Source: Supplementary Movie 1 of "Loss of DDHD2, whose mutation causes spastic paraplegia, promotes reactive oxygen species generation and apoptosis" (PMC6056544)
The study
DDHD2 is an intracellular phospholipase A1 whose mutation causes the hereditary spastic paraplegia SPG54. The authors study DDHD2 knockout mice and cells, asking what the enzyme does for mitochondria and the response to oxidative stress.

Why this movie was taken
To follow DDHD2 in living cells under oxidative stress. The cells are DDHD2 knockout mouse embryonic fibroblasts stably expressing wild-type human DDHD2 tagged with mCherry (presumably red). They were treated with 0.1 mM tert-butyl hydroperoxide (an oxidant) for 30 min, then loaded for 15 min with 0.1 µM MitoPeDPP, a mitochondrial lipid peroxidation probe (presumably green). Single panel, confocal laser scanning microscope, 37 °C. The movie legend says one image every 3 s; the methods say every 1 s for 10 min, so timing is uncertain. No clock or scale bar is printed. A companion movie shows an active-site mutant (S351A).

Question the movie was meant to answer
How do the DDHD2 signal and the MitoPeDPP signal behave relative to each other over time?

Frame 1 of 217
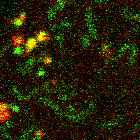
We are looking into a small region of fibroblast cytoplasm that has already been under oxidative stress for about 45 minutes. tert-Butyl hydroperoxide drives radical chain reactions in membrane lipids. MitoPeDPP carries a cationic group that draws it into energised mitochondria, where lipid hydroperoxides oxidise it to its fluorescent form. DDHD2 removes an acyl chain from phospholipids and, in neurons, also breaks down triglycerides; in unstressed cells it is mostly cytosolic and associated with early secretory membranes. These knockout cells rely on the tagged enzyme alone, so the movie can ask whether DDHD2 meets peroxidised mitochondria and what follows for the peroxide signal.

Peroxidation is already uneven. Dim, thread-like MitoPeDPP stretches, probably mitochondria with modest peroxidation, run through the cytoplasm with little DDHD2, while a few compact bodies are bright. DDHD2 is concentrated in patches rather than spread evenly. Two neighbouring bodies carry both signals strongly; others have DDHD2 beside a peroxidised spot, or one signal nearly alone. This mixture would fit DDHD2 gathering on damaged mitochondria, but one frame cannot show recruitment. Chance proximity, aggregated enzyme, contact with another organelle or channel bleed-through remain possible, and overlap at this resolution does not prove membrane binding.

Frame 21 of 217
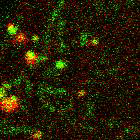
DDHD2 and the peroxide signal travel together on some compact bodies while staying partly distinct, so at least part of the overlap looks like physical association rather than chance crossing. Over these 20 frames (about 20 to 60 s), the two neighbouring double-positive bodies separate within a few frames, come back into contact late in the interval and part again, so they behave as separate organelles that meet repeatedly. One keeps a DDHD2-rich patch against its MitoPeDPP-bright part as it moves, though the patch shifts from one side to the other. That would fit enzyme on part of a peroxidised mitochondrion, or a separate DDHD2-bearing structure held against it; motion between channel scans could exaggerate the offset.

Association is not universal. A bright MitoPeDPP body a little further away stays low in DDHD2, while a nearby DDHD2 patch stays weak in MitoPeDPP. Simple bleed-through therefore cannot explain all the overlap, and a bright peroxide signal alone does not guarantee strong enzyme signal. Neither steady DDHD2 recruitment nor loss of the peroxide signal is evident yet.

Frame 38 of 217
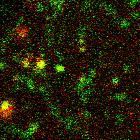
DDHD2 stays with one peroxidised body while that body travels, which strengthens the case for a physical link. Over these 17 frames (about 17 to 51 s), the pair jitters back and forth and ends nearly two of its own diameters away, and the DDHD2-rich side passes from one flank of the MitoPeDPP-bright core to the opposite flank. That suggests the pair tumbles, or that enzyme-bearing material slides around a mitochondrial fragment. A fixed offset between channels would not reverse in this way.

Other contacts are looser. The peroxidised body beside the upper DDHD2 patch leaves, and the patch stays nearly in place. The large DDHD2 body near the edge carries a MitoPeDPP focus that comes and goes within a few frames, strong again at the end. Its peroxidised part therefore probably turns or shifts in depth, although a neighbour touching it repeatedly would look similar.

The body low in DDHD2 shows slightly more mCherry in the last frames, but no more than it had in its first frames, so this is fluctuation and not recruitment. MitoPeDPP has not clearly fallen where DDHD2 is present.

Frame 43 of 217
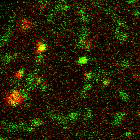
DDHD2-bearing structures and peroxidised bodies make and break contact within seconds, so their association looks dynamic. Over these 5 frames (about 5 to 15 s), the smaller double-positive body draws out into a short chain reaching the brighter one. A DDHD2-rich piece with a small MitoPeDPP cap then stands apart, while the rest merges with, or overlaps, the bright body. This could be a mitochondrial fragment dividing, or separate organelles touching and parting; confocal blur cannot tell them apart.

The bright double-positive body keeps its DDHD2 flank as it moves away, supporting a stable link there. The MitoPeDPP focus on the large DDHD2 body slides to its far side and is weak by the end, another of the swings it shows within a few frames.

The MitoPeDPP-dominated body passes close to the double-positive one, then apparently jumps away, if it is the same body, without clearly gaining DDHD2. Proximity alone therefore does not transfer visible enzyme.

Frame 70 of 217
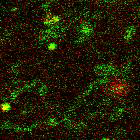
DDHD2-bearing structures and peroxidised bodies gather into a cluster and then disperse, so their association still looks like repeated contact rather than steady accumulation. Over these 27 frames (about 27 to 81 s), the large DDHD2 body leaves the edge and travels about three of its own diameters to meet the bright double-positive body, which also approaches it. It carries strong MitoPeDPP signal, first centrally and then on one flank. Several double-positive bodies briefly line up, perhaps tethered or sharing a cytoskeletal track. The large body then slides past them and fades: its MitoPeDPP drops first, mCherry follows within a few frames, and both are gone. A body sinking with its DDHD2-rich part last in focus would do this, so selective clearance of peroxide is not shown.

A second large DDHD2 patch appears, diffuse, beside the thread-like mitochondria while the first is still in view, so these are two structures. A smaller DDHD2 focus meets those threads for several frames and leaves, and the enzyme does not spread along them.

By the end, one compact body is strongly MitoPeDPP-positive with little DDHD2, while another near the edge carries both; identities are uncertain after the crowding.

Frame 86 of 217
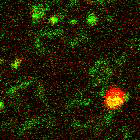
DDHD2 and lipid peroxide signals now rise together in one large body, the most extensive co-enrichment so far. Over these 16 frames (about 16 to 48 s), the diffuse DDHD2 patch beside the thread-like mitochondria brightens and gains a sharp edge. A small MitoPeDPP focus appears at its margin about halfway through, then a broader double-positive domain shifts from one flank to fill roughly half the body. DDHD2 thus sharpens first and MitoPeDPP follows. The other half stays DDHD2-rich with little MitoPeDPP, so bleed-through alone does not explain the overlap.

DDHD2 might be accumulating around a peroxidised mitochondrion that it captured or engulfed. However, blur giving way to a sharp outline also fits a preformed body rising into the focal plane. It would be a second such body, because this patch was already present while the earlier large one was still in view. If it was out of focus, its failure to spread along the nearby threads says little about whether contact is enough for enrichment.

Elsewhere, several compact peroxidised bodies still carry little DDHD2. The peroxide signal rises with the enzyme here, giving no sign of clearance.

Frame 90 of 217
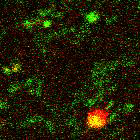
The large DDHD2 body now travels with its peroxide domain as one unit, so the two signals are physically coupled there. Over these 4 frames (about 4 to 12 s), it creeps slowly, then shifts by roughly its own diameter in the last interval. Nearby mitochondria do not shift with it, so this is not drift of the whole field. Such a burst could be a motor-driven run or release from a tether; one step cannot tell.

The body keeps its two-part organisation: MitoPeDPP stays concentrated in one half, which tilts slightly toward the direction of travel. A MitoPeDPP focus touching its flank does not keep that contact after the jump, so it was probably a neighbouring mitochondrion rather than part of the body.

Size and MitoPeDPP hold roughly steady, so the earlier build-up has levelled off; mCherry is saturated over about half the body and cannot show a further gain. That favours a preformed body coming into focus over continuing recruitment, without excluding rapid capture. Compact peroxidised bodies elsewhere still hold little DDHD2, and MitoPeDPP shows no clear fall alongside the enzyme.

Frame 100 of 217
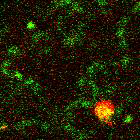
The large DDHD2 body stays coupled to its peroxide domain, but the way the two are arranged inside it changes. Over these 10 frames (about 10 to 30 s), the body jiggles within a fraction of its diameter, then moves nearly one diameter toward the thread-like mitochondria in the last few frames, as if a loose tether gave way to a directed pull. Meanwhile MitoPeDPP spreads from one side toward the centre, leaving DDHD2 as a partial rim. Rotation or a different optical section through a mitochondrion partly enclosed by enzyme could explain this; mixing inside the body is also possible.

A small DDHD2-rich protrusion shows briefly on one flank midway, and another trails the body at the end. These may be small DDHD2-bearing structures attaching or pulling away, though movement during scanning can also distort the edge.

One compact peroxidised body with little DDHD2 fades into a diffuse patch, while another stays bright. Because that fading occurs without visible DDHD2, it may be defocus and cannot be credited to the enzyme.

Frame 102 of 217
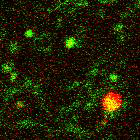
The large DDHD2 body keeps its peroxidised domain while it moves about half its diameter in two frames (2 to 6 s). Its two-part organisation also sharpens again, with a DDHD2-rich, MitoPeDPP-poor cap leading and the peroxide-rich part trailing. That fits rotation of a compartmented body better than complete mixing. A small DDHD2-bearing piece stays behind, joined only by faint signal at the end, so it may be a pulled-out tether, a detaching fragment or a separate neighbour.

A compact peroxidised body abruptly reappears where a diffuse patch had persisted, bright and with only slight DDHD2 on one flank. Movement into focus explains this better than new peroxidation within seconds, and supports defocus as the cause of the earlier fading.

I should also qualify my earlier search for a fall in MitoPeDPP: its oxidation to the fluorescent form is essentially irreversible, so stable signal would not exclude enzymatic removal of peroxidised lipid.

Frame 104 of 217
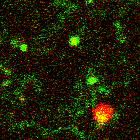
The large DDHD2 body reverses course, moving back by roughly three-quarters of its diameter over these two frames (2 to 6 s), toward the small DDHD2-bearing piece it had left behind. The gap closes until the piece lies almost against it, as elastic recoil on a tether would do, although opposing motors or chance could also reverse it. This makes a detached fragment less likely, without proving a connection.

The peroxide-rich part now leads and the DDHD2-rich cap trails. The body therefore backed up without turning around, so the cap is not a fixed front that pulls it. MitoPeDPP occupies a slightly tighter region at the end, while DDHD2 persists around it, consistent with a small tilt and no mixing.

Smaller peroxidised bodies move independently: one darts to a diffuse MitoPeDPP patch and stops beside it. The brightest keeps only modest DDHD2, now central rather than on its flank, probably through rotation. Neither recruitment nor clearance is evident.

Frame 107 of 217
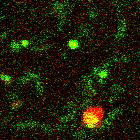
The large DDHD2 body keeps moving the same way, peroxide-rich part first and DDHD2-rich cap trailing. Over these 3 frames (about 3 to 9 s) it covers about half its diameter, mostly in the middle step, and then slows. Part-way through, the cap bulges and the body looks two-lobed before rounding up again. That could be a soft body stretched as it is pulled, or two joined compartments turning side-on; movement during the scan could also skew it. MitoPeDPP ends up covering more of the body, but a sharp cap stays poor in it, which again fits tilt better than mixing.

The small DDHD2-bearing piece is no longer distinct. It may have merged with the body or left focus, so the tether idea stays untested.

A smaller peroxidised body moves away from the large one with very little DDHD2, while the brightest keeps its modest central enzyme. Neither shows clear recruitment.

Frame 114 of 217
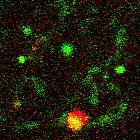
The large DDHD2 body keeps its two-part organisation through another reversal, so the coupling between enzyme and peroxide domain withstands changes of direction. Over these 7 frames (about 7 to 21 s), the body briefly elongates, creeps back with its DDHD2-rich cap leading, then runs the other way, peroxide-rich part first, by about 1.3 diameters in the last three frames. It ends between two thread-like mitochondrial stretches, which could mean a shared cytoskeletal track; slow creep followed by a fast run fits opposing motors or a released tether.

The brightest compact body loses most of its modest central DDHD2 within about three frames, while a small DDHD2-bearing piece appears nearby. A DDHD2 focus later touches its flank for one frame and is gone in the next. The enzyme there was therefore probably a separate structure that detached or slid out of overlap. MitoPeDPP persists without it, though with softer edges, perhaps from defocus.

Two smaller peroxidised bodies part, and another travels outward, all with little DDHD2.

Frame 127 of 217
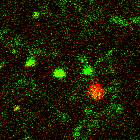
The large DDHD2 body probably moves through the depth of the cell as well as across it. Over these 13 frames (about 13 to 39 s), it slips partly over the field edge, then runs inward about two and a half diameters in three frames, peroxide-rich part trailing. It blurs as it goes: MitoPeDPP falls to background while a diffuse DDHD2 patch remains. The patch stays faint, then brightens and rounds up, with MitoPeDPP speckle returning last. If this is the same body, it left focus and came back, which strengthens the preformed-body reading of the earlier build-up.

Its peroxide domain is now weaker than before it faded. An optical section through the DDHD2-rich cap could explain this, and because oxidised probe does not readily revert, clearance by the enzyme is a poor inference.

A compact peroxidised body meets the haze and ends close beside the large one, yet gains no evident DDHD2. Two others show slight mCherry, too little and too late to call recruitment. The left-hand peroxidised foci pair, part and end as one compact body, which could be contact, overlap or fusion.

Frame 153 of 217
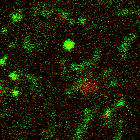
The large DDHD2 body probably leaves the focal plane again, its peroxide-rich part first. Over these 26 frames (about 26 to 78 s), it holds both signals for one frame, then MitoPeDPP falls to near background while the DDHD2 patch stays compact for about six more frames before fading abruptly. The faint DDHD2 haze drifts back toward the thread-like mitochondria and partly brightens at the end. A body sinking or tilting so that its DDHD2-rich cap is last in the optical section would give this order. The earlier fall in MitoPeDPP is not good evidence of clearance, because oxidised probe does not readily revert. Dispersal of the enzyme remains possible.

The thread-like mitochondria beside the haze bend and rearrange. Overlap appears at its margin, but DDHD2 does not spread along the threads, so contact still shows no recruitment.

The compact peroxidised body beside the large one moves away to a brighter neighbour within a few frames, so that closeness was passing. The brighter body, nearly free of mCherry, sits still and then runs about seven of its own diameters in four frames, too fast and straight for diffusion and probably motor-driven. It stops with only slight central mCherry. Strong peroxidation can evidently persist with little detectable DDHD2.

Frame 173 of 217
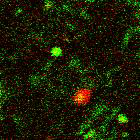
The large DDHD2 body most likely stayed intact while out of focus, because a compact body with the same two-part organisation returns. Over these 20 frames (about 20 to 60 s), the haze briefly brightens beside a mitochondrial thread with MitoPeDPP on that flank. It then drifts away and nearly vanishes before a DDHD2-rich patch recovers. In the last three frames this patch can be followed as it creeps, then jumps just over a diameter and sharpens, ending about two diameters from where it recovered. DDHD2 is bright first, and a modest peroxide domain then shows in one half with a DDHD2-rich cap opposite. Enzyme dispersal, which I left open, becomes less likely. The speed suggests motor-driven transport or tether release.

The intensely peroxidised round body stays sharp throughout, so the fading reflects movement of the DDHD2 body itself, not a focus shift of the whole field. That round body wanders toward the threads and partly back, keeping strong MitoPeDPP and only slight mCherry.

Mitochondria nearer the edge curl into a transient loop beside compact peroxidised bodies, which carry slight mCherry but no strong DDHD2.

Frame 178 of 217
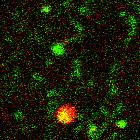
The large DDHD2 body still contains a substantial peroxide domain, and it probably rises or turns as it travels, bringing more of that domain into the optical section. Over these 5 frames (about 5 to 15 s), it keeps one overall direction and covers just over its own diameter, with uneven steps but no reversal, while the compact peroxidised bodies barely shift. That looks more like directed transport than jiggling. MitoPeDPP grows from a modest patch to a bright domain filling over half the body, on the leading side, while a DDHD2-rich rim trails.

The body also looks slightly larger and brighter in both signals, which favours refocusing. Further oxidation of the probe is possible, but no mitochondrion visibly docks to supply the signal. This recovery supports my earlier view that the weakened domain reflected optical sectioning, not clearance.

The intensely peroxidised round body broadens slightly and its faint central mCherry fades, so DDHD2 is not accumulating there.

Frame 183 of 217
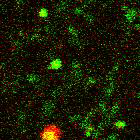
The large DDHD2 body moves in bouts, as expected for motor-driven transport with pauses or a tether that intermittently gives way. Over these 5 frames (about 5 to 15 s), it advances for two steps, stalls and backs up slightly, then jumps most of its own diameter in the last step. The peroxide-rich part still leads and the DDHD2-rich cap trails, so their arrangement survives both the stall and the run. The body now crosses the field edge, so its total MitoPeDPP signal can no longer be judged.

The intensely peroxidised round body also travels that way, over roughly its own diameter, while the compact body near the edge barely shifts. Local cytoplasmic flow or a shared track is possible; whole-field drift is unlikely. A weak DDHD2 focus near the round body lags behind as the gap widens, arguing against firm attachment. The round body regains only a trace of mCherry, consistent with earlier fluctuations rather than recruitment.

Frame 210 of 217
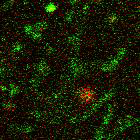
The large DDHD2 body turns back from the field edge and probably moves out of the focal plane again, so its enzyme-peroxide coupling outlasts another excursion. Over these 27 frames (about 27 to 81 s), it slips further over the edge, then returns with its DDHD2-rich cap leading and a strong peroxide domain behind. It next travels about one and a half diameters inward and becomes a soft, mostly DDHD2 patch. That patch dims, partly recovers with mixed signal and dims again while it swings to and fro by more than a diameter, so transport continues out of focus. Loss of both signals, with MitoPeDPP falling more, fits a section grazing the cap; with one compact peroxidised body still sharp, whole-field defocus is unlikely.

The intensely peroxidised round body shifts about two of its own diameters without coming near the DDHD2 body and shows a transient trace of mCherry at its margin. In the last few frames it softens to a diffuse patch at the same spot. Having stayed bright until then without enzyme enrichment, it more likely left focus than lost its peroxide to DDHD2. Threads beside the DDHD2 haze still show no enzyme spreading along them.

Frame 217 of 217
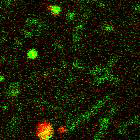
The large DDHD2 body comes back into focus and runs about three of its own diameters to the field edge, regaining its peroxide domain as it goes. Over these 7 frames (about 7 to 21 s), the soft DDHD2 patch brightens first, the MitoPeDPP domain then re-forms on its leading side with the DDHD2-rich cap trailing, and the body slows. Mostly directed motion suggests motor-driven transport, and recovery of both signals again argues against peroxide clearance. A small DDHD2 piece appears beside it, at the end of a mitochondrial thread.

A compact peroxidised body acquires DDHD2 on one flank and keeps a neighbouring enzyme focus throughout, though it shifts and partly separates: more likely a touching structure than uniform recruitment. Another small body with both signals is in view for a few frames. The diffuse peroxidised patch sharpens again into an intensely peroxidised round body with little mCherry, so it had most likely left focus.

Overall, DDHD2 couples durably to the peroxidised domains of two large bodies in turn and contacts others transiently. Progressive recruitment and peroxide removal remain undemonstrated here; the S351A movie could test whether enzyme activity matters.

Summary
Tert-Butyl hydroperoxide peroxidises membrane lipids, MitoPeDPP reports that damage, and DDHD2 can cleave phospholipids. If the enzyme helps handle damaged mitochondria, it should meet them. The 217 frames span about 3.6 min at 1 s or 10.8 min at 3 s per image; the movie legend and the stated 10 min favour 3 s, used below.

From the start, DDHD2 sat in patches and peroxidation was uneven: compact bodies were bright and thread-like mitochondria dim. Until about 3.5 min (frame 70), DDHD2 structures and peroxidised bodies touched, travelled together, clustered and separated. A first large DDHD2 body carried MitoPeDPP until it faded near 3 min (frames 58–61). A second was already present nearby as a diffuse patch, and became sharp with a MitoPeDPP-rich domain at about 4.3 min (frame 86). It moved in bouts and reversed direction, retaining both domains when clearly in view. It blurred near 5.9 min (frames 119–125), from 6.7 to 8.5 min (frames 135–172) and from 9.7 to 10.5 min (frames 194–211), and a similar body returned each time, most likely the same one changing depth. Other peroxidised bodies stayed bright with little DDHD2.

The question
Partly. DDHD2 foci coincide with MitoPeDPP far more than chance: 87% of focus sightings lie in the brightest tenth of the MitoPeDPP image, against 7–11% after flipping one channel. These are repeated sightings of a few bodies. Bleed-through is minor, because the large patch can lack MitoPeDPP entirely (frames 119–125) and bright MitoPeDPP bodies can be nearly free of mCherry (frames 113–121 and 138–144). Peroxidation alone therefore does not predict visible DDHD2. The durable cases are the two large bodies; other contacts are brief.

Progressive recruitment is not shown. The build-up at frames 70–86 could be refocusing, and compact peroxidised bodies became poorer in mCherry: their median mCherry-to-MitoPeDPP ratio fell from 0.63 (frames 1–30) to 0.21 (frames 121–150), then recovered to about 0.3. Background mCherry also fell by about 40%, so bleaching contributes. MitoPeDPP does not fall selectively and lastingly beside DDHD2, and its near-irreversible oxidation makes it a poor readout of clearance.

In the S351A movie, DDHD2 foci also meet MitoPeDPP above chance (39% against 9–12%), often beside bright thread-like mitochondria, so contact does not require catalytic activity. One region per movie, with different density and timing, cannot support a quantitative comparison, and nothing here establishes mitochondrial binding or stress dependence.

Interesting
The large bodies have distinct DDHD2-rich and MitoPeDPP-rich parts. Each could be an organelle holding a mitochondrial fragment, perhaps an autolysosome, since mCherry stays fluorescent in lysosomes (PMC3931630). A lipid droplet is less obvious, as DDHD2 did not coat droplets in neuroblastoma cells or neurons (PMC10665947). The two parts are clear, their identity is not. LAMP1, LC3, lipid-droplet and matrix markers with electron microscopy would test this.

The second body's peroxide-rich part faces much the same way whether it leads or trails. A channel offset is unlikely: small double-positive bodies show no average offset, and the first large body's domain mostly lay on the opposite side. Restricted turning, perhaps by a tether, is more likely. Confidence is moderate. Volume imaging would test it, and nocodazole would test microtubule dependence.

When a large body blurs or returns, DDHD2 is last to go and first to come back, in both bodies. A smaller peroxide domain inside or beneath a wider DDHD2 shell would explain this reversible order, but a dimmer signal would also drop out first. Z-stacks would separate these.

MitoPeDPP is brightest in round bodies, with threads dim. Damaged mitochondria may fragment, or oxidised probe may collect in lysosomes or droplets. The contrast is clear, but I am unsure of the cause, as I saw no definite fragmentation. A matrix marker, organelle markers and time-lapse from oxidant addition, with a Drp1 knockout, would help.

